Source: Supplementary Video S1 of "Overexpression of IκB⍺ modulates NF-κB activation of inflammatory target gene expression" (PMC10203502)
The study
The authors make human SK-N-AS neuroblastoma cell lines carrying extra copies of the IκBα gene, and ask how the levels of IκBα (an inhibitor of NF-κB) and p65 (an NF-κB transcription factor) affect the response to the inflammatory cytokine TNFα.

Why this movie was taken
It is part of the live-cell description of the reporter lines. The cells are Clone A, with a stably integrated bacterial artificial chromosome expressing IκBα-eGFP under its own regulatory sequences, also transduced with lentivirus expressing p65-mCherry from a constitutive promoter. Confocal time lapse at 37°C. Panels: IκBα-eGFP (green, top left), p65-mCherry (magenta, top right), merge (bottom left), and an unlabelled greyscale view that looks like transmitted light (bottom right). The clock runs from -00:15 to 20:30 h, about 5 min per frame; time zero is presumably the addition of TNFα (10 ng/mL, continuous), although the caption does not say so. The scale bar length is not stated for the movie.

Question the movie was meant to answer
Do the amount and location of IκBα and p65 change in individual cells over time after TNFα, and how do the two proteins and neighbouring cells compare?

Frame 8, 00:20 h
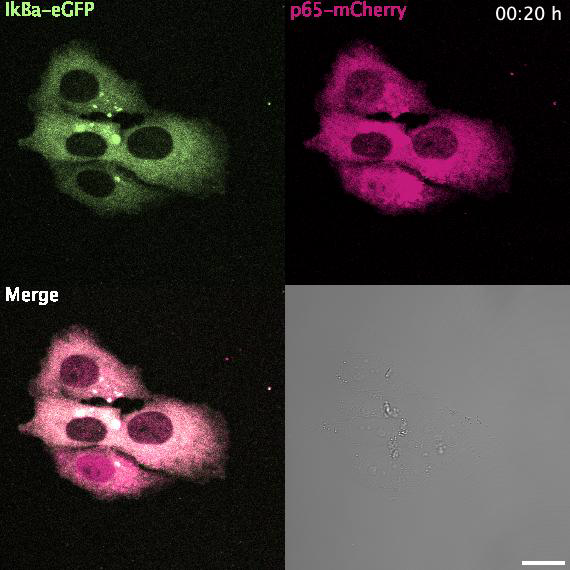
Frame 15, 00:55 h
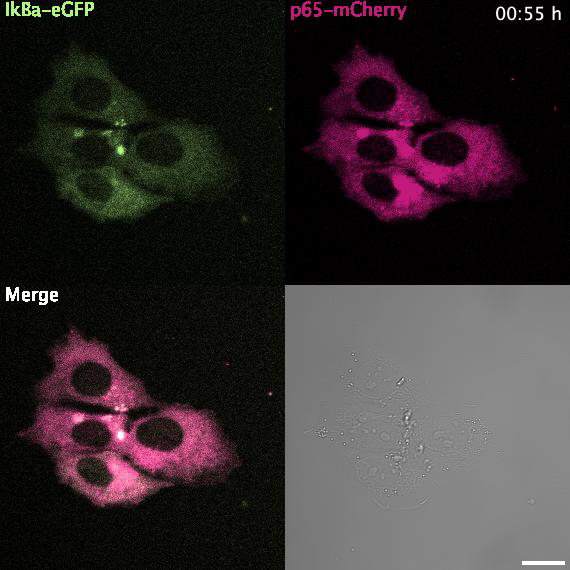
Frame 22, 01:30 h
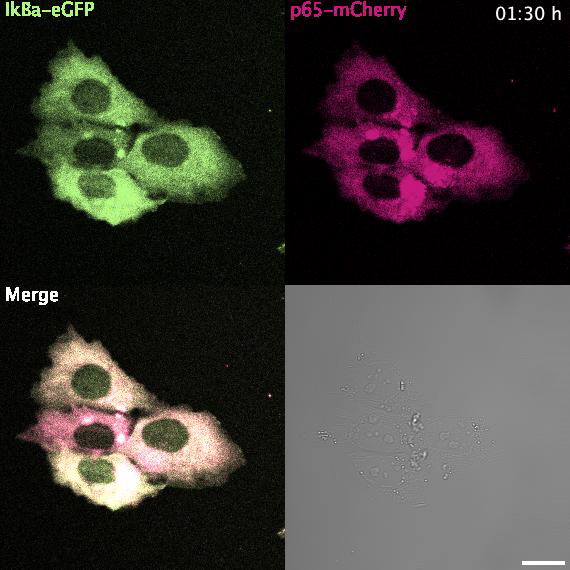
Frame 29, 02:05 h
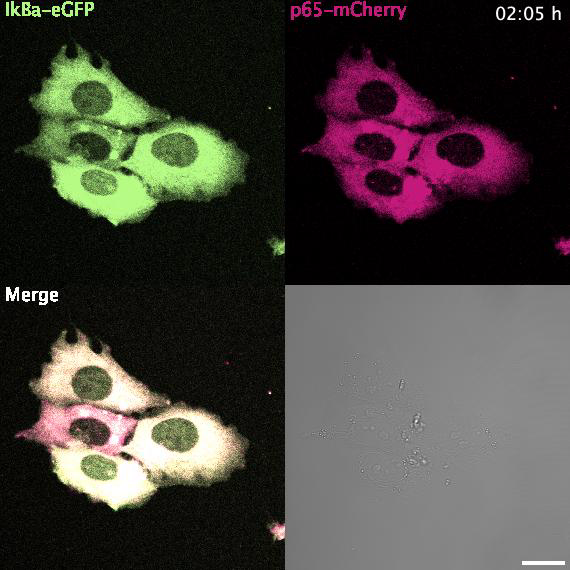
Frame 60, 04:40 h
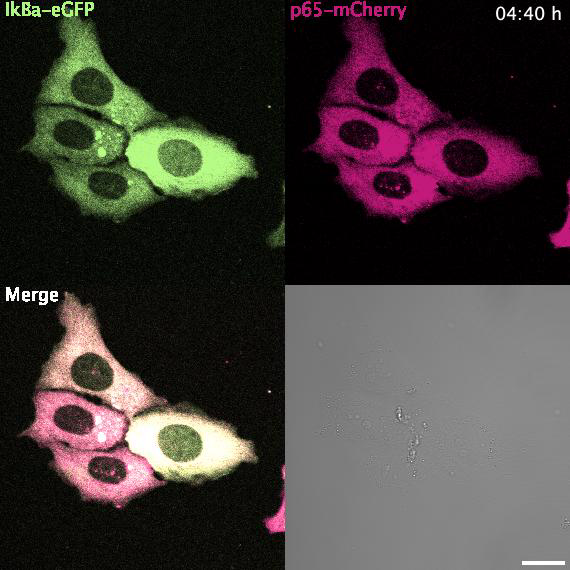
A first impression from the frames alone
P65 leaves the nucleus while the IκBα reporter is still at its low. In round after round, p65-mCherry is excluded from the nucleus while IκBα-eGFP is near its minimum and recovers only later. In the textbook loop, newly made IκBα enters the nucleus and carries p65 out, so the visible inhibitor should return first. Known lags such as eGFP maturation and untagged endogenous IκBα may account for this. The sharpness and repetition also leave room for IκBε, p105/p100, or a small IκBα pool below detection doing the export. If so, IκBα-eGFP abundance reports recovery of the reserve and not the shutdown itself.

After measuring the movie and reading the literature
P65 leaves nucleus before its glowing inhibitor returns
In all 21 cycles scored in four cells over 12 hours, p65 left the nucleus while the visible IκBα reporter was near its lowest and the reporter reached half recovery about 37 minutes later; slow maturation of the GFP tag is the likeliest but untested cause.

In the textbook NF-κB loop, TNFα destroys IκBα, p65 enters the nucleus and induces IκBα, and new IκBα carries p65 out. The first reader saw p65 already out while IκBα-eGFP was still low, and suggested that another inhibitor might do the exporting.

The order is real in this movie. I tracked the four founder cells and scored 21 pulses before 12 h. p65 half-exit fell within 5 min of the IκBα-eGFP minimum in 16 of 21; visible IκBα reached 10% recovery 16 min after half-exit and 50% recovery 37 min after, positive in 21 of 21. Visible IκBα was lower at exit than at entry in 21 of 21. No nuclear eGFP wave preceded exit. Three measurement geometries agree, and clipping affects green peaks, not troughs. The strongest wording must be softened: the minimum precedes 80% exit in 19 of 21, so recovery has just begun, and in one pulse 10% recovery came first. After 12 h one of six pulses breaks the 10% order.

The cause is untested; no perturbation exists in this movie and there is no second one. I favour reporter delay (about 0.6): new IκBα-eGFP could bind p65 before it fluoresces. At a green minimum synthesis must already be on. Correcting for an assumed 14.5-36 min maturation half-time lifts estimated IκBα at 80% exit to the entry level in 8-13 of 21 pulses without dark-protein decay and 14-20 with it; but at half-exit in only 3-7 or 10-16, and with a 7 min half-time in 0 or 3. So maturation is sufficient only under unmeasured, plausible rates. Blots showing IκBα-eGFP strongly back at 60 min fit, since movie eGFP is then 0.19-0.42 of its early level in 4 of 4 cells, but they come from cells without p65-mCherry and were read by eye. Against it, the lag shortens over successive rounds (rho -0.64), though clipping may contribute.

Genuine hysteresis, with a little new or protected nuclear IκBα sufficing, is next. IκBε looks weak because NFKBIE barely rises in clone A, yet clone A + p65 was not profiled. Endogenous IκBα is nearly lost. CLK2-type termination is untested.

The source paper, read in full with all five figures, and Adamson 2016 (passages) report out-of-phase oscillation. I found neither the lag nor a maturation caveat. What is left is a set of per-pulse numbers from four neighbouring cells, and a caution for this line: visible IκBα recovery did not mark the moment p65 left the nucleus.

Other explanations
None is excluded by the movie.
- True hysteresis (little new IκBα suffices because it is made and bound beside p65, or is protected from IKK in the nucleus): about 0.2, alone or with maturation. For: exit below entry level in 21/21; nuclear IκBα is reported protected from TNFα-induced degradation; in later rounds entry lags the half-fall of IκBα by 16 min. Against: no nuclear eGFP wave before exit (0/21).
- Untagged or truncated IκBα: about 0.09. Authors report almost complete loss of endogenous IκBα in the clones (Fig. 1E); intermediate bands exist.
- IκBε or p105/p100: about 0.06. NFKBIE nearly flat and NFKB1/NFKB2 weak in clone A. But clone A + p65 was not profiled, NFKBIE partly recovers in clone B + p65, RNA is not protein, and the authors did not perturb other inhibitors.
- IκBα-independent termination, e.g. CLK2: about 0.03. Timing would fit; untested.
- Display or tracking artefact: about 0.02.
LMB keeps p65 nuclear while eGFP reappears from about 50 min (Fig. 4D,E, clone B): supports CRM1-dependent export, does not separate inhibitors.

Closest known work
Nearest: PMC4935804 (Adamson 2016; passages opened). Same: IκBα-eGFP BAC with p65-mCherry in SK-N-AS under TNFα, reported out of phase. It states IκBα-eGFP timing matches endogenous IκBα, citing immunoblots. Not found there: the lag, or lower visible IκBα at exit than entry. Its supplements were not available to me.
PMC10203502 (source, opened): as above.
PMC11082251 (passages opened): early IκBα-independent p65 termination by CLK2, before IκBα resynthesis; biochemical, different mechanism.
PMC2747007 (passages opened): GFP-p65 oscillations; asks whether p65 exits independently of IκB; no IκBα imaged.
PMC6721548 (passages opened): p65/IκBα complexes drop at 30-45 min and re-form by 90 min, fixed HeLa, IL-1α.
PMC4869934 (keyword passages): RelA/IκBα in SK-N-AS; no lag found.
PMC8938947 (passages opened): maturation limits dynamic readout, yeast; no EGFP value used.
PMC5106790 (search abstract only): textbook order.
Left as new: only the per-pulse numbers for a known out-of-phase relation. Search was limited; Nelson 2004 not opened.

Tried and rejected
First tracker lagged behind nuclei, replaced; lowest cell after frame 178 followed with hand-set positions. Clipping, black level, duplicate frames and ROI geometry rejected as causes of the order. Offsets of 0, 3, 5 levels barely change the correction at 80% exit; at half-exit they lower it (decay-on, 14.5 min: 37 to 28). My first claim that maturation removes the entry/exit difference rested on medians; per-pulse counts made it conditional. The idea that a constant lag separates circuit from fluorophore was dropped: the lag is not constant.

